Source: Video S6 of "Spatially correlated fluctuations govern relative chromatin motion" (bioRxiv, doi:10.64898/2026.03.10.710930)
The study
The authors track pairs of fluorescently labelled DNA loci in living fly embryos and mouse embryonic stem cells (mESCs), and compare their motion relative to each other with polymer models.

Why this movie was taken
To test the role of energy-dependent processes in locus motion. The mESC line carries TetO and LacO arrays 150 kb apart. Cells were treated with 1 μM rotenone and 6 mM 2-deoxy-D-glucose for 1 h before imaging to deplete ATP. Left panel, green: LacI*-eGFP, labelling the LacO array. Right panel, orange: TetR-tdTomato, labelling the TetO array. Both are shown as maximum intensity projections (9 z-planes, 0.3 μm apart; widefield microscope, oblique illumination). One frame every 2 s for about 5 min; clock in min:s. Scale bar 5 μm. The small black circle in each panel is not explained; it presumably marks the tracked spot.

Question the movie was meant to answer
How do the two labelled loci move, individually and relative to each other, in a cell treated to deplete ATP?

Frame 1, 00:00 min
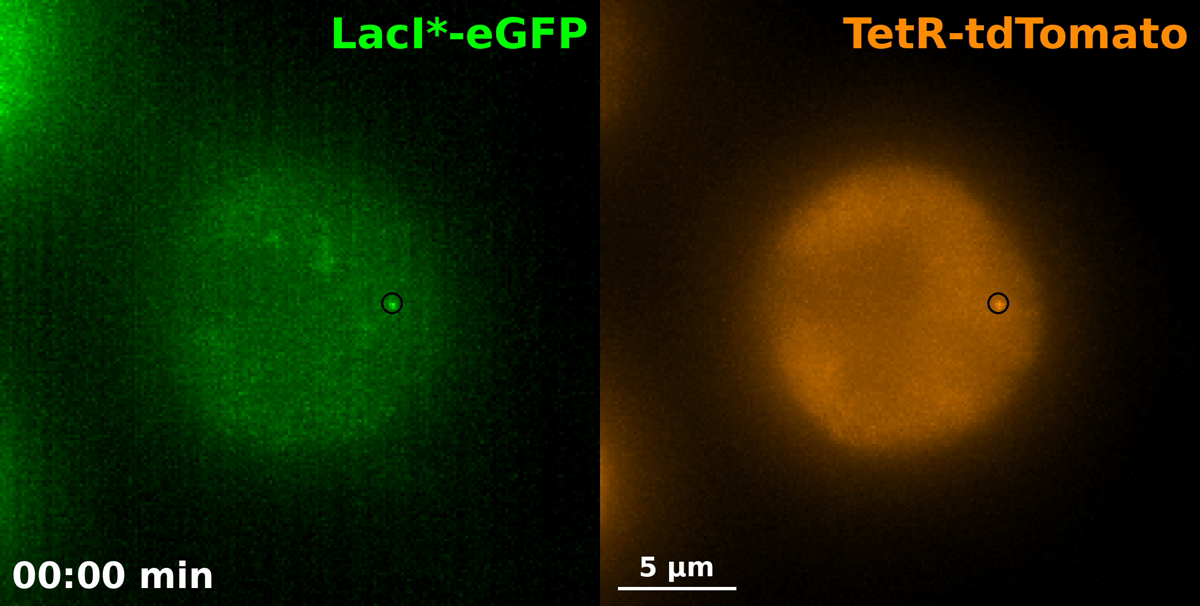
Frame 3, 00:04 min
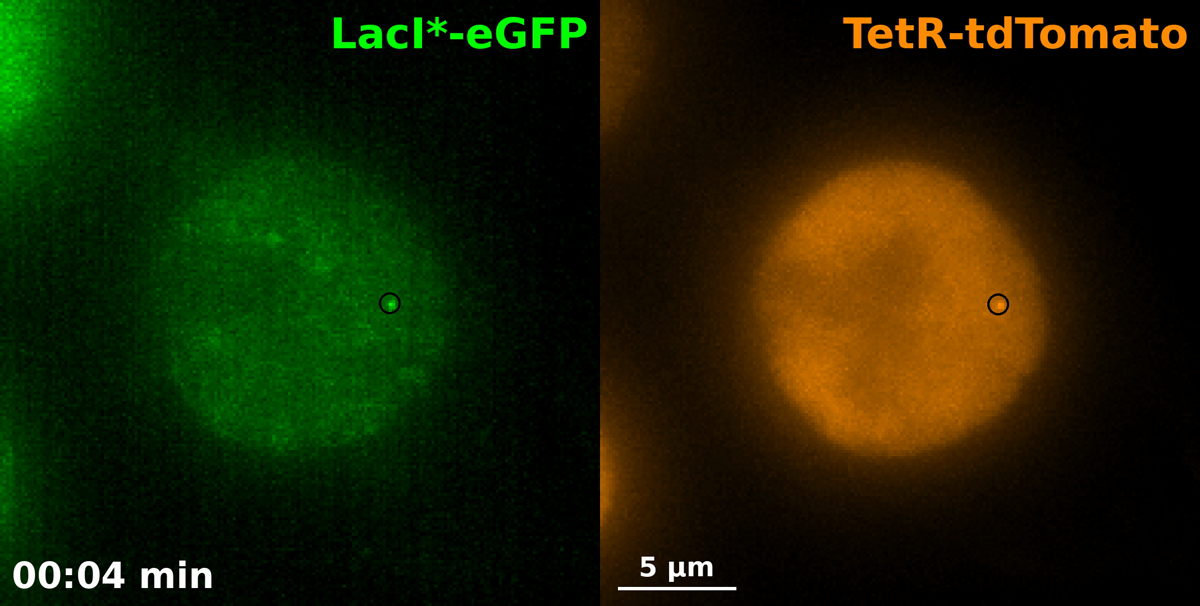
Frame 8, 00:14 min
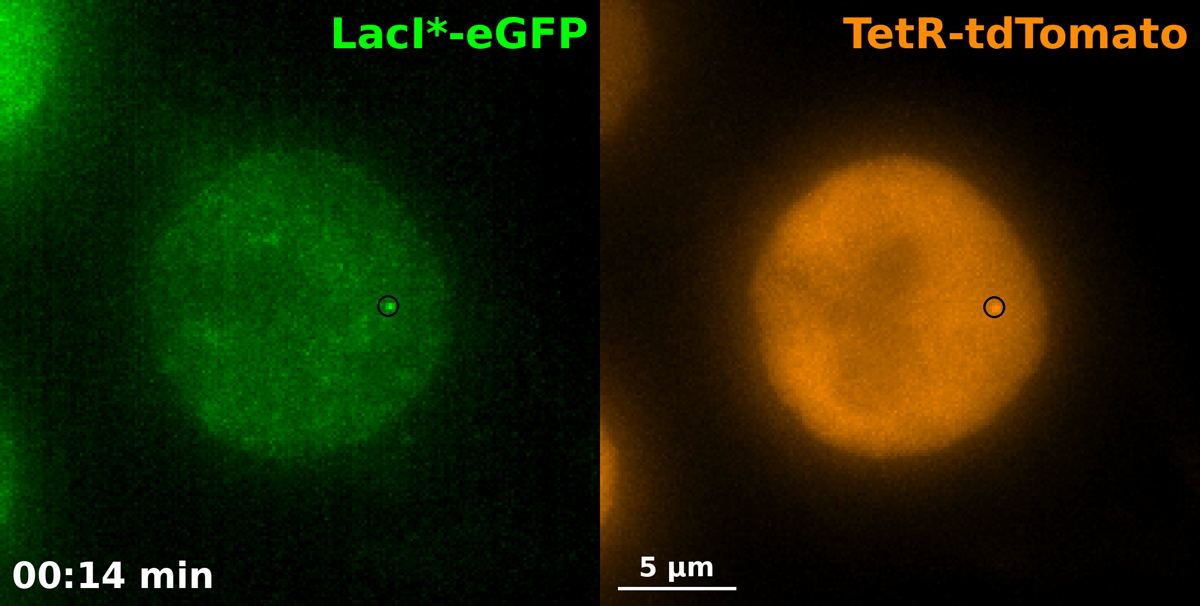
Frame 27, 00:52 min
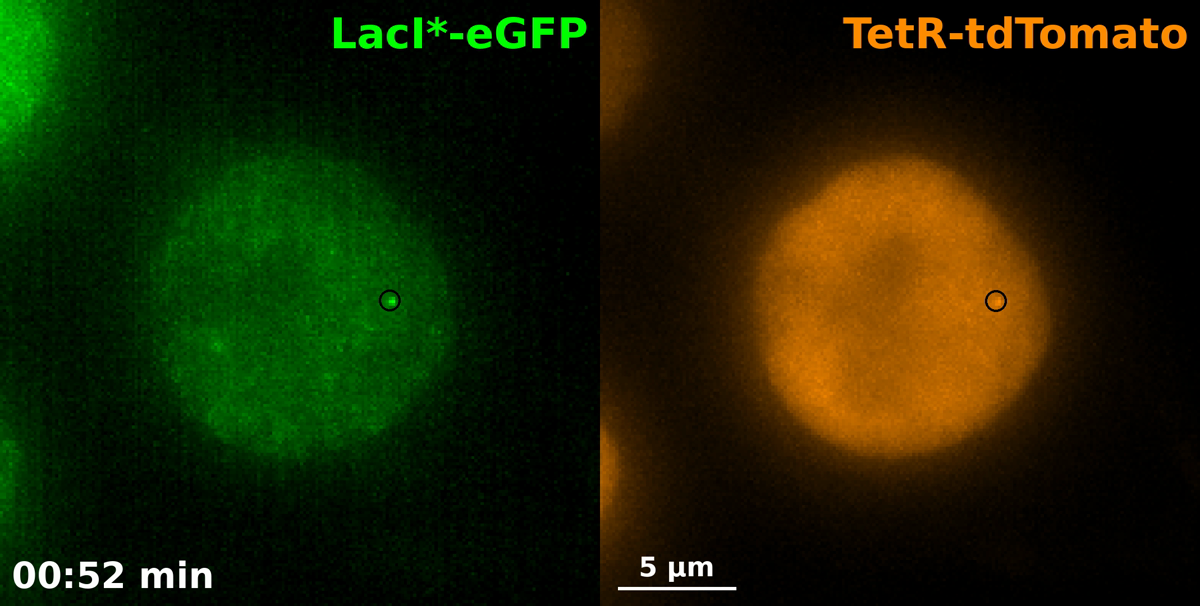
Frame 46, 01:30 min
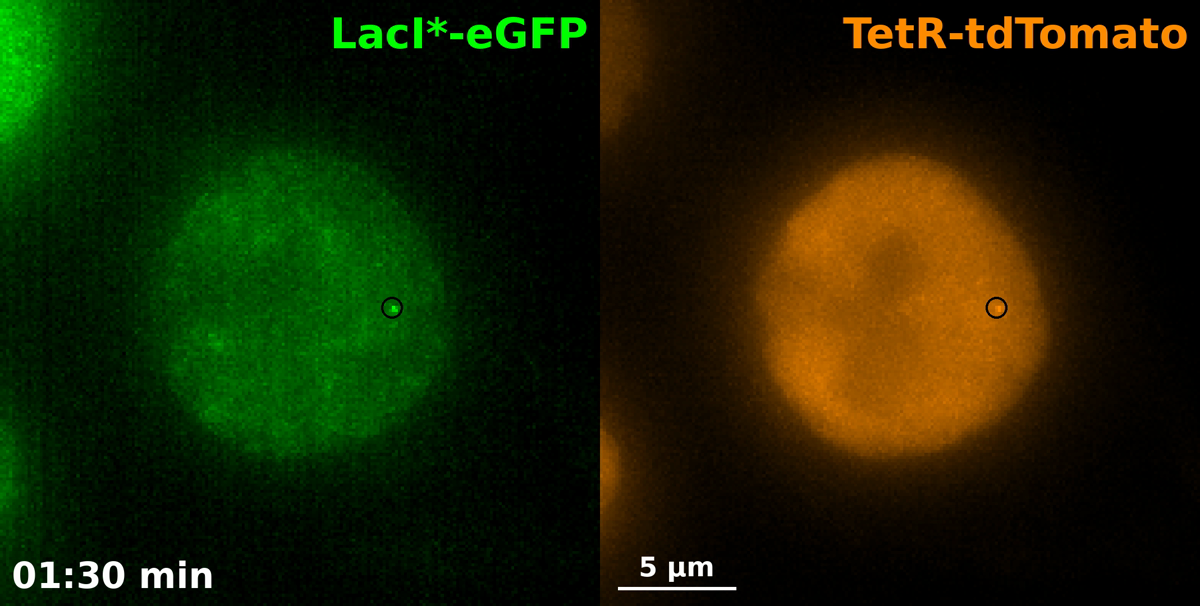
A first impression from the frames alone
The 150 kb pair keeps a nearly fixed separation vector while it is carried more than a micrometre. Seen: each locus moves up to about 1.3 µm from its start, but the projected gap stays near 0.23 µm and varies by only about 0.04 µm per axis, near the localisation error. Known: a flexible 150 kb linker should change extension and direction over minutes. Inference: local chromatin may behave as a stiff or gel-like patch after treatment, with active agitation gone. Alternatively the constant part of the vector is channel misregistration and the true linker is shorter. The TetO spot often sits toward one side of its circle, so circle centres may not be exact locus positions. One test lies in this movie: a real linker vector should turn with the nucleus, by about 10° or 0.04 µm at the tip, while a registration offset should not.

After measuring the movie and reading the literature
One energy-starved chromatin pair barely changes its spacing
In the one energy-starved mouse stem cell filmed, two DNA spots 150,000 bases apart kept nearly the same spacing and direction for five minutes, about three times steadier than two pairs in untreated cells; the paper already reports this slowing as an average over many cells.

Two limits come first. Only one treated cell was filmed, so the cause cannot be shown. And the test the first reader proposed, whether the separation vector turns with the nucleus, does not decide: a rotating vector fits better than a fixed offset, but a fifth of time-shifted controls do as well. A camera offset may supply much of the constant vector.

The observation itself holds in 1 of 1 treated pair. The gap is 0.238 ± 0.037 µm, with a spread of about 0.04 µm per axis, while the locus travels up to 1.39 µm. Most of that travel is the nucleus, which shifts and turns about 12 degrees; inside it the locus moves less than 0.5 µm. The ends of a short linker share nuclear motion in any cell, so the informative fact is how little the vector changes.

That change is small but not nil. Injected fixed pairs give 0.015-0.029 µm, and an injected moving pair is recovered at about its full size. The real pair fluctuates 1.3 to 2 times above this floor and has memory between frames. It is quiet, not rigid. Both untreated pairs, in one movie, spread about three times more per axis, and none of their one-minute windows is as quiet as any in the treated cell.

Does this show a gel-like patch? It is untested. The locus's own motion inside the nucleus fell as well, and at 10-40 s the ratio of relative to single motion is alike in the two cells. At 60-120 s the treated ratio is lower, at 2 s it is higher; both ends are poorly determined. General damping is enough to explain the movie. A flat two-point curve is also normal at 150 kb in untreated stem cells (PMC9729113).

The source paper already reports the biology as a population mean: Gamma2 falls from about 0.0034 to 0.0016 µm2 s^-1/2 on ATP depletion (Fig. 3f). The movies show a fall in the same direction, to 0.22-0.30 of the untreated value, larger than the paper's 0.47. Because the paper uses single axes, I do not claim that absolute values match. Gel-like trapping of pairs is known from B cells (PMC6591236).

What is left is a question for the deposited tracks: does relative motion fall more than shared motion over minutes? The paper's weaker-flow simulations predict the reverse (Fig. S5c). My evidence for it is one cell and weak. I judge the observation real and already covered by the paper as an average, with its mechanism undecided.

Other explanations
1. A constant channel offset supplies most of the vector and the true linker is shorter: about 30%. For: no bead image; nuclear outlines give inconsistent offsets, -0.02/0.03 µm (edges) and 0.08/0.19 (mask centroid) in S6, -0.20/0.08 and -0.15/-0.10 in S5; the rotation test fails its null (20.9%), and the vector swings back at the end without the nucleus. Against: a rotating vector fits better than a fixed offset (RSS 0.425 vs 0.480) and the joint fit gives a rotating part of 0.32 µm, 95% 0.15-0.51, though this bootstrap is outweighed by the null test. A linker of about 0.24 µm is ordinary for this construct (inferred from <R>/D in Fig. 3c and the 11-15 µm cell axes). This rival does not explain the small fluctuation and can coexist with the best explanation.
2. Cell-to-cell differences (for example a compact or cohesin/CTCF-held pair, or cell cycle), not ATP loss, are the main cause: about 25%. Long quiet stretches occur in untreated mESCs at 150 kb (PMC9729113). Against: the fall in single-locus motion, and the paper's population mean.
3. Distinct chromatin gel or solid state: about 10%. The treated two-point exponent, about 0.24, is not diagnostic: radial exponents near 0.2 are normal at 150 kb in untreated mESCs.
4. Smoothing by tracker or circle drawing: under 3%; independent refits agree.
5. Motion hidden along z: possible, untestable in a projection.

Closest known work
Nearest: the source preprint 10.64898/2026.03.10.710930 (opened): same line and treatment, slower relative motion as a population mean. Left over: a single-cell illustration of how steady the vector can be.
PMC9729113, Mach et al. 2022 (passages read): TetO-LacO 150 kb apart in mESCs, radial MSD exponents near 0.2, flat stretches in simulated traces read as cohesin/CTCF loops, bead correction. Differs: 30 s interval; no ATP-depletion passage returned.
PMC6591236, Khanna et al. 2019 (passages read): VH-DHJH pairs in B cells trapped, near stay near and remote stay remote, explained as a cross-linked gel near the sol phase. Same form of observation; other locus and cell, no ATP depletion in the passages read.
PMC3694102 (abstract opening only): ATP depletion and chromatin hypercondensation; no pair tracking in the abstract.

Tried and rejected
Rotation test of true linker versus camera offset: favoured a linker by fit and bootstrap but failed a circular-shift and reversal null, so it is not used as proof. Nuclear-outline matching as registration standard: too coarse. First tracking script returned nothing, replaced by a check. A first nuclear-frame estimate suggested more coherence after treatment; after noise correction no difference at 10-40 s. Exact agreement of Gamma2 with Fig. 3f: withdrawn because the per-axis definition differs. Searches on ATP depletion and locus motion found no closer open paper.

